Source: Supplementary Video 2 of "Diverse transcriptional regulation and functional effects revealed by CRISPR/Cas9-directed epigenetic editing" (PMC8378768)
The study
The authors use a catalytically dead Cas9 fused to the DNMT3A catalytic domain, steered by guide RNAs, to place DNA methylation on the promoter of IGFBP2 in cultured human cells. They then test what this does to gene expression and cell behaviour.

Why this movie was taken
It is one of a set comparing clones of MCF7, an epithelial breast cancer line, that received IGFBP2 guides or non-targeting control guides. This file shows one field (Pos3) of clone 2 (C2), derived from a single cell of the older MCF7 batch transfected with active dCas9-DNMT3A and IGFBP2 guides 3 and 6. Green is H2B-Dendra2, marking nuclei to follow movement and divisions; yellow is MARCKS-mVenus, marking cell membranes to show cell shape. Control clones carry a different membrane colour and are not in this file. Single-panel confocal time-lapse, 25x water objective, one frame every 12 min, clock in h:min from 00:00 to 14:36. The final frame is black apart from its labels. Scale bar 100 µm.

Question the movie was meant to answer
How do cells of this targeted clone look, move and divide over about 14 hours?

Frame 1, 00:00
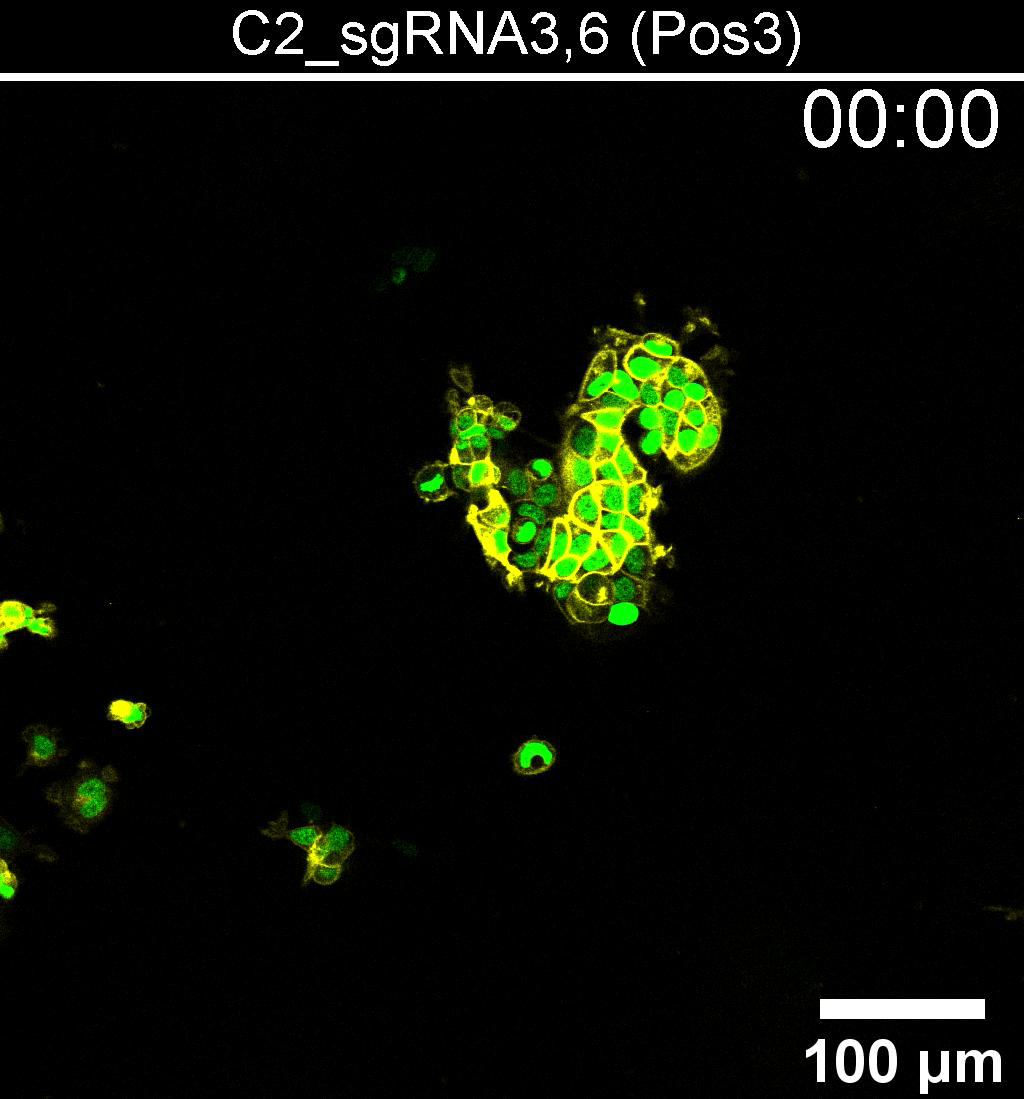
These MCF7 cells grow as an epithelium: in this line, E-cadherin junctions normally hold neighbours together, so colonies expand by division and by coordinated shifting more than by single-cell escape. IGFBP2 is a secreted protein that binds insulin-like growth factors, and in other work it also acts through integrins, so methylating its promoter could alter proliferation, adhesion or motility. Because maintenance methylation can copy such marks through division, a clone might inherit the change. The movie tests behaviour only; it does not show methylation or IGFBP2 level, and this file has no control clone.

At the start the cells are mostly cohesive. MARCKS-mVenus outlines polygonal cells sharing continuous borders in a curved colony of several dozen, with looser, dimmer cells between its two arms, while small groups and single cells lie apart. Marker brightness varies widely between neighbours, probably from uneven reporter expression and differing height in the confocal plane. The clone is cycling: a rounded cell at the colony's outer edge has H2B-Dendra2 condensed into an irregular bar, consistent with metaphase. An isolated round cell below has chromatin in a bright horseshoe, which could be a prometaphase ring, a nucleus indented by a vacuole, or dying chromatin; later frames should decide.

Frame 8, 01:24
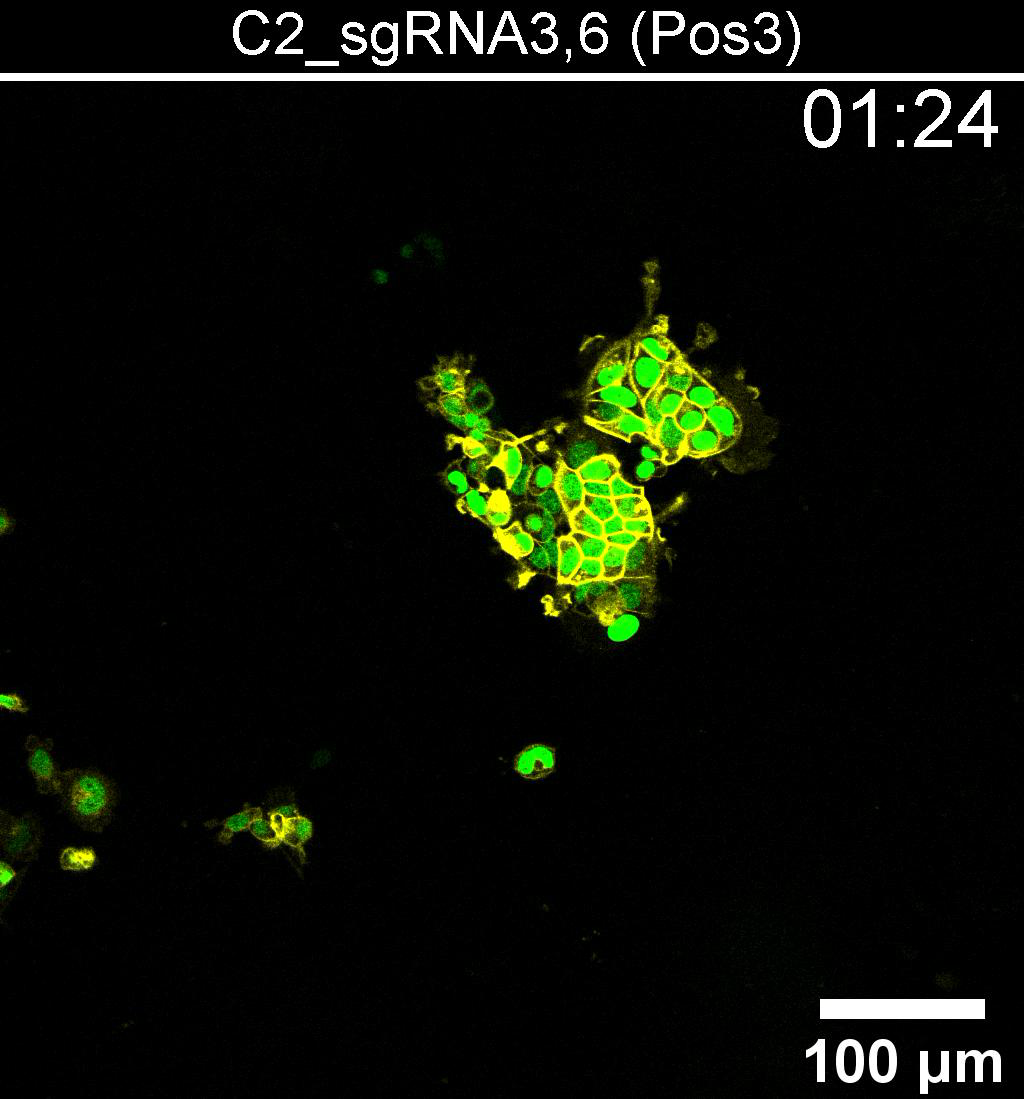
The colony is tearing in two along a cell-cell boundary. The narrow neck holds through 00:24, then gives way by about 01:00, leaving two sheets facing each other across a gap that still holds a few cells. Each sheet keeps continuous MARCKS-mVenus borders, so junctions within it withstand the pull that parts the neck. The upper sheet spreads a thin, dim lamellipodium from its outer side, away from the tear, so its edge cells are probably crawling outward and loading the neck; contraction within both sheets could contribute.

The metaphase reading is confirmed: the plate persists at 00:12, the chromosomes look irregular at 00:24, probably a plate tilted toward us, and by 00:36 two separate daughter nuclei lie beside the colony, where they stay. The isolated cell's chromatin keeps its horseshoe shape for 84 minutes without dividing or fragmenting, which weakens the prometaphase reading and favours an indented nucleus.

Motility varies: one small, compact cell travels over 90 µm past a nearly stationary neighbour, perhaps by amoeboid movement or drifting while loosely attached.

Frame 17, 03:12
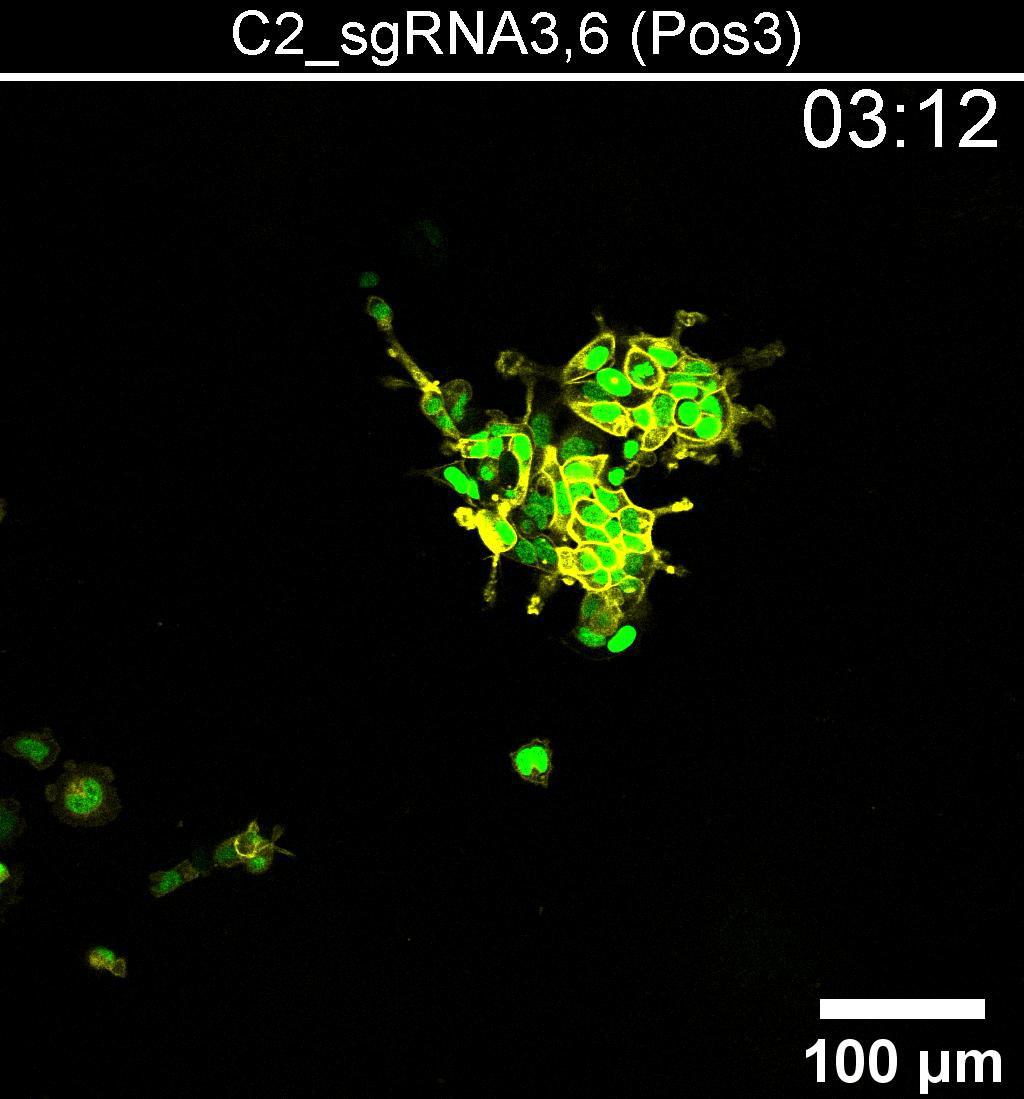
The colony stops pulling apart and its edge becomes more exploratory. The upper sheet withdraws its broad lamellipodium and, like the lower sheet, extends several narrow arms with ruffled, club-like tips, while the gap between the sheets barely widens. This fits my earlier idea that outward crawling loaded the neck, but does not prove it. The arms probably test for adhesion, with little net advance because cell-cell junctions still hold the sheets together.

The loose left arm yields more: its end cell advances about 60 µm, mostly by 02:24, yet stays tethered by a thin MARCKS-mVenus-labelled strand. That looks like leader-cell migration with contacts stretched rather than broken.

Division continues inside the upper sheet, where a cell has rounded up with condensed, irregular H2B-Dendra2 by 03:12, consistent with prometaphase or early metaphase. The isolated cell's horseshoe fills in to a notched nucleus as its outline turns angular, further favouring a living cell with an indented nucleus.

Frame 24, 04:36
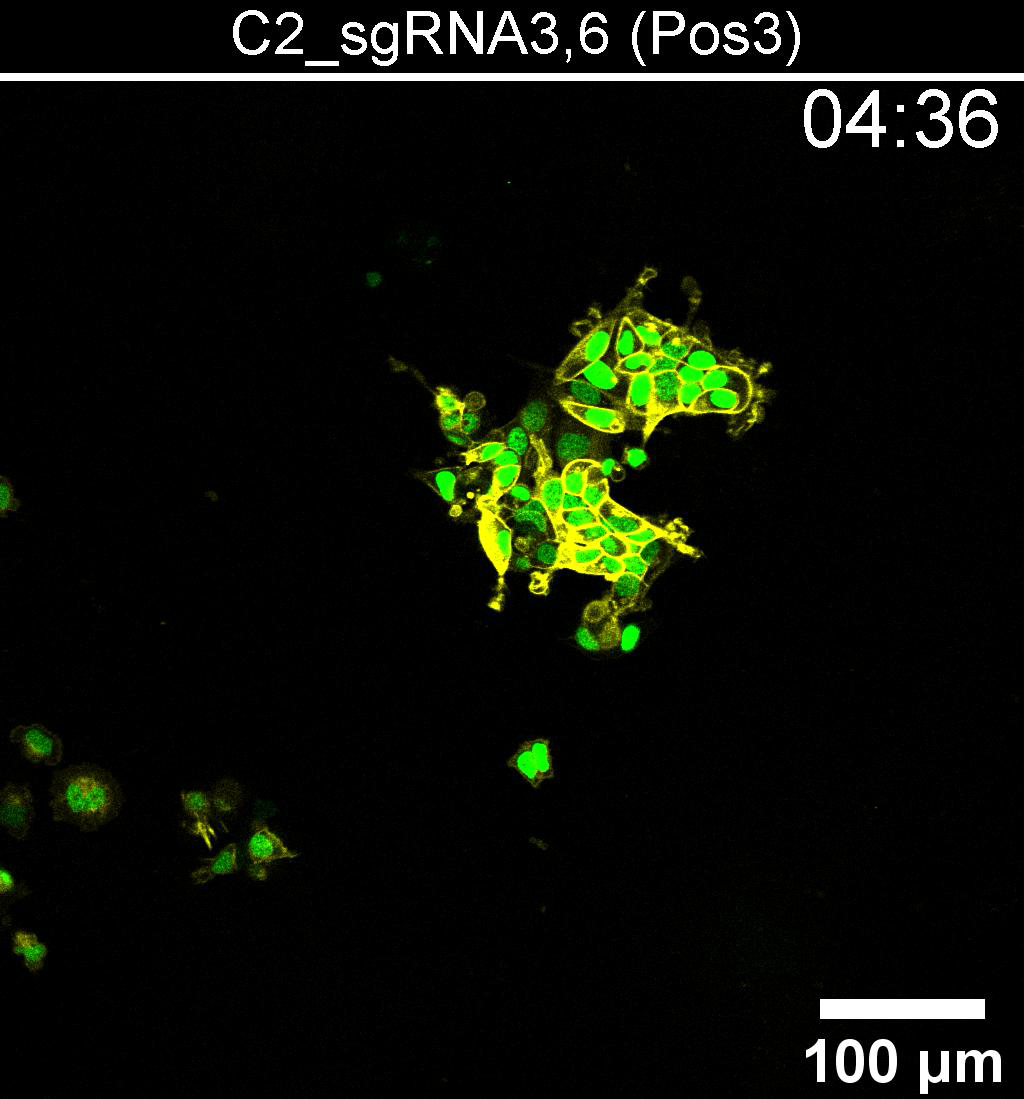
The left arm's exploratory advance fails. The end cell is still held out on its strand at 03:36, but by 03:48 both it and the strand are gone, while shorter protrusions remain on the cluster at its base, about 70 µm away. The likely reading is that its front adhesions let go and elastic and actomyosin tension pulled it home. The cluster shows only its three earlier nuclei until 04:12 and a fourth at 04:24, so the return is probable rather than traced; the cell could first have lifted out of the optical section. Either way, this revises my leader-cell reading: the excursion was not sustained migration. Arms on both sheets likewise retract and regrow with little net advance.

The upper-sheet mitosis is confirmed: condensed chromatin persists through 03:48, two small daughter nuclei lie side by side by 04:00, and the daughters are spread back into the sheet by 04:36. Cohesion survives division. A hole opens by 03:48 where the lower sheet meets its dimmer neighbours, is widest at 04:00 and closes by 04:24, so these cells can also restore lost contact.

The isolated cell's notch has deepened into two lobes without cell division, leaving a lobed nucleus or two overlapping nuclei as possibilities.

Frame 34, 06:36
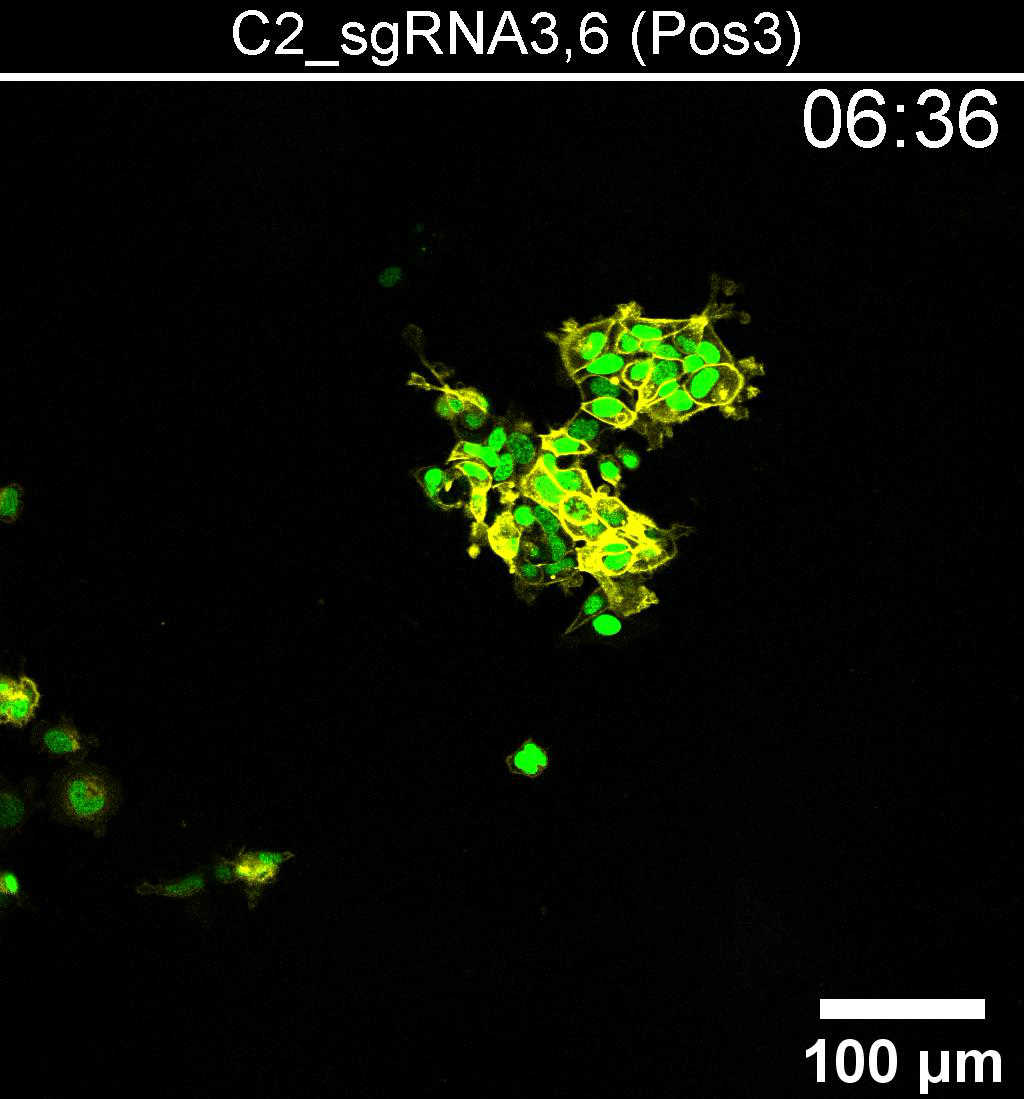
The colony is now reversing its tear. The uppermost cells of the lower sheet move about 20 µm toward the upper sheet, mostly by 06:00, and by 06:36 the two brightly labelled borders almost meet, with a dimmer cell lying between them. So the split was not final. The dim cells in the gap probably kept a mechanical link that MARCKS-mVenus showed poorly, though active crawling of the lower sheet could also close the gap. Optical sections cannot prove that junctions have re-formed.

The lower sheet's border with its dim neighbours proves weak: the hole reopens there at 05:12 and closes again by about 06:00, so pull and repair alternate at one place. The upper sheet's outer border now runs nearly straight between ruffling tips, suggesting edge tension, perhaps actomyosin, held at local adhesion points. The spindle-shaped cell flanking the lower sheet pulls in its long tail and rounds up, while the left arm regrows forked protrusions with little body advance.

No new division is clear. The isolated cell's nucleus stays compact and lobed, and the cell neither divides nor travels. In the small distant cluster, one cell elongates away as its neighbours bunch together, so looser cells still rearrange more freely.

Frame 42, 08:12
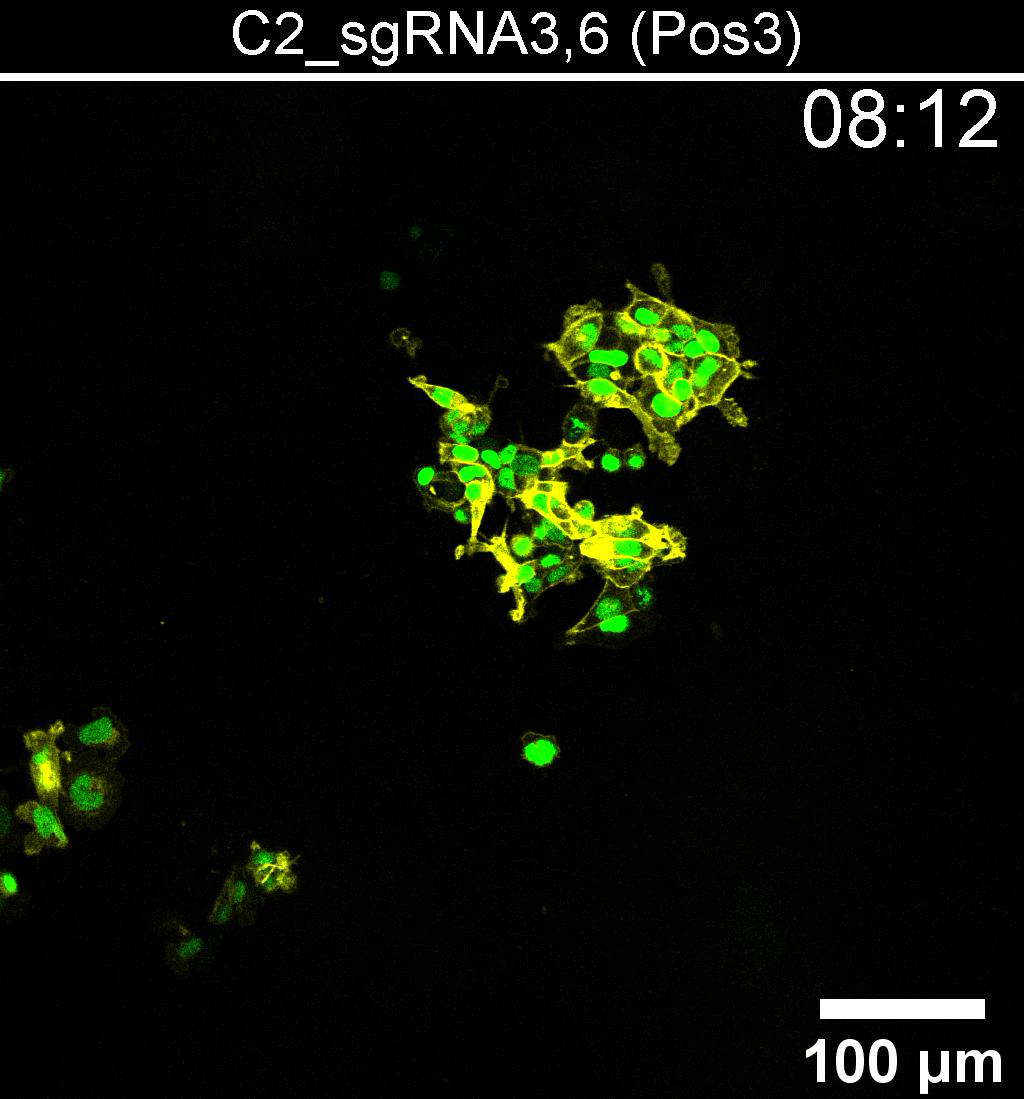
The lower sheet is now losing cohesion from within, and its new link to the gap cells does not last. From 07:00 a cell on its inner side draws out a tapering process that reaches the gap cells, so the notch beside it becomes a closed hole, about 20 by 33 µm at 07:36, behind an arch labelled by MARCKS-mVenus. By 08:00 the process has gone, its cell lies flat, the hole is open and the sheet has drawn into narrow, irregular clumps. The process probably pulled on its contact until that failed. Unlike the earlier hole, this one does not heal.

The dim cell between the sheets enters mitosis at the same moment, rounding with condensed, irregular H2B-Dendra2 by 08:00. In other cells, mitotic entry reduces adhesion to the matrix (PMC10104879), so its rounding may have helped to release the link, though this timing cannot prove it. A dim cell below the lower sheet shows a compact chromatin bar at 07:36 that becomes a broken ring by 08:12, probably another mitosis, though cell death is not excluded.

On the left arm, a nucleus now occupies the protrusion, so a cell body is advancing, while a membrane remnant stays ahead, apparently detached. The distant cluster separates further. The isolated cell's lobes come and go without division, favouring one deformable nucleus or changing overlap.

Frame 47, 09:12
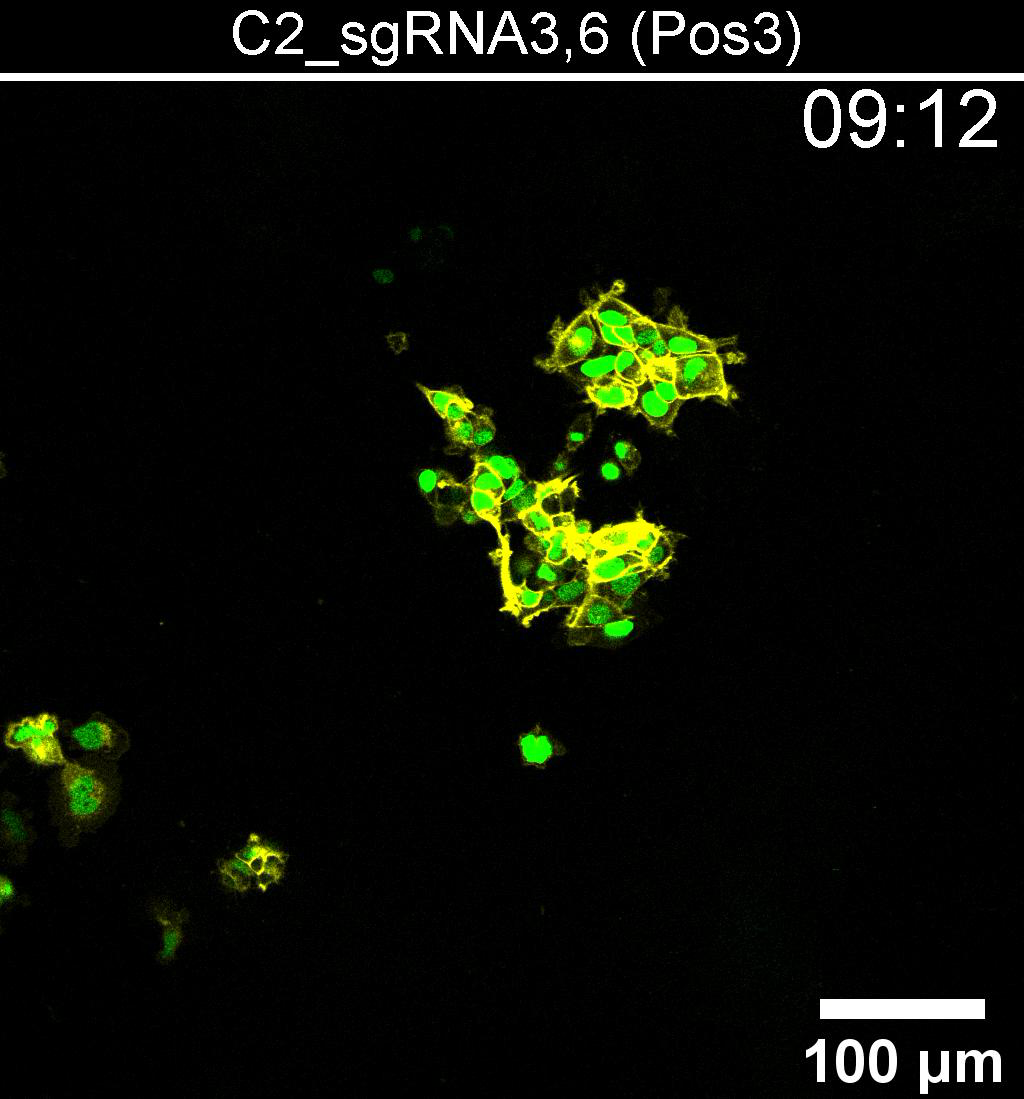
The colony is contracting and reconnecting in part, while the two sheets again draw apart and the cell between them divides. The dim gap cell holds a metaphase plate through 09:00; by 09:12 two chromatin masses lie about 20 µm apart in separating cell bodies, one toward each side of the gap. Anaphase thus falls within one 12-minute step, about an hour after condensation. Once round, this cell no longer spanned the sheets, which may have helped them to part.

The upper sheet pulls in its long inner arm by 08:48, and the lower sheet's facing arm shortens by 09:12. Within the lower sheet, the outer clump extends a bright MARCKS-mVenus process from 08:48 that reaches the left-hand cells by 09:12. This partly reverses the cohesion loss I described; the curved strand suggests a tensioned bridge, though the section cannot show junctions.

Looser groups pull together too: at the field's edge, a spindle-shaped cell shortens after 08:48 and its group becomes compact, probably by contraction after adhesions release.

An upper-sheet cell shows H2B-Dendra2 in a broken ring from 08:36, consistent with prometaphase. The condensed cell below the lower sheet leaves the section after 08:24, unresolved. The isolated cell remains undivided.

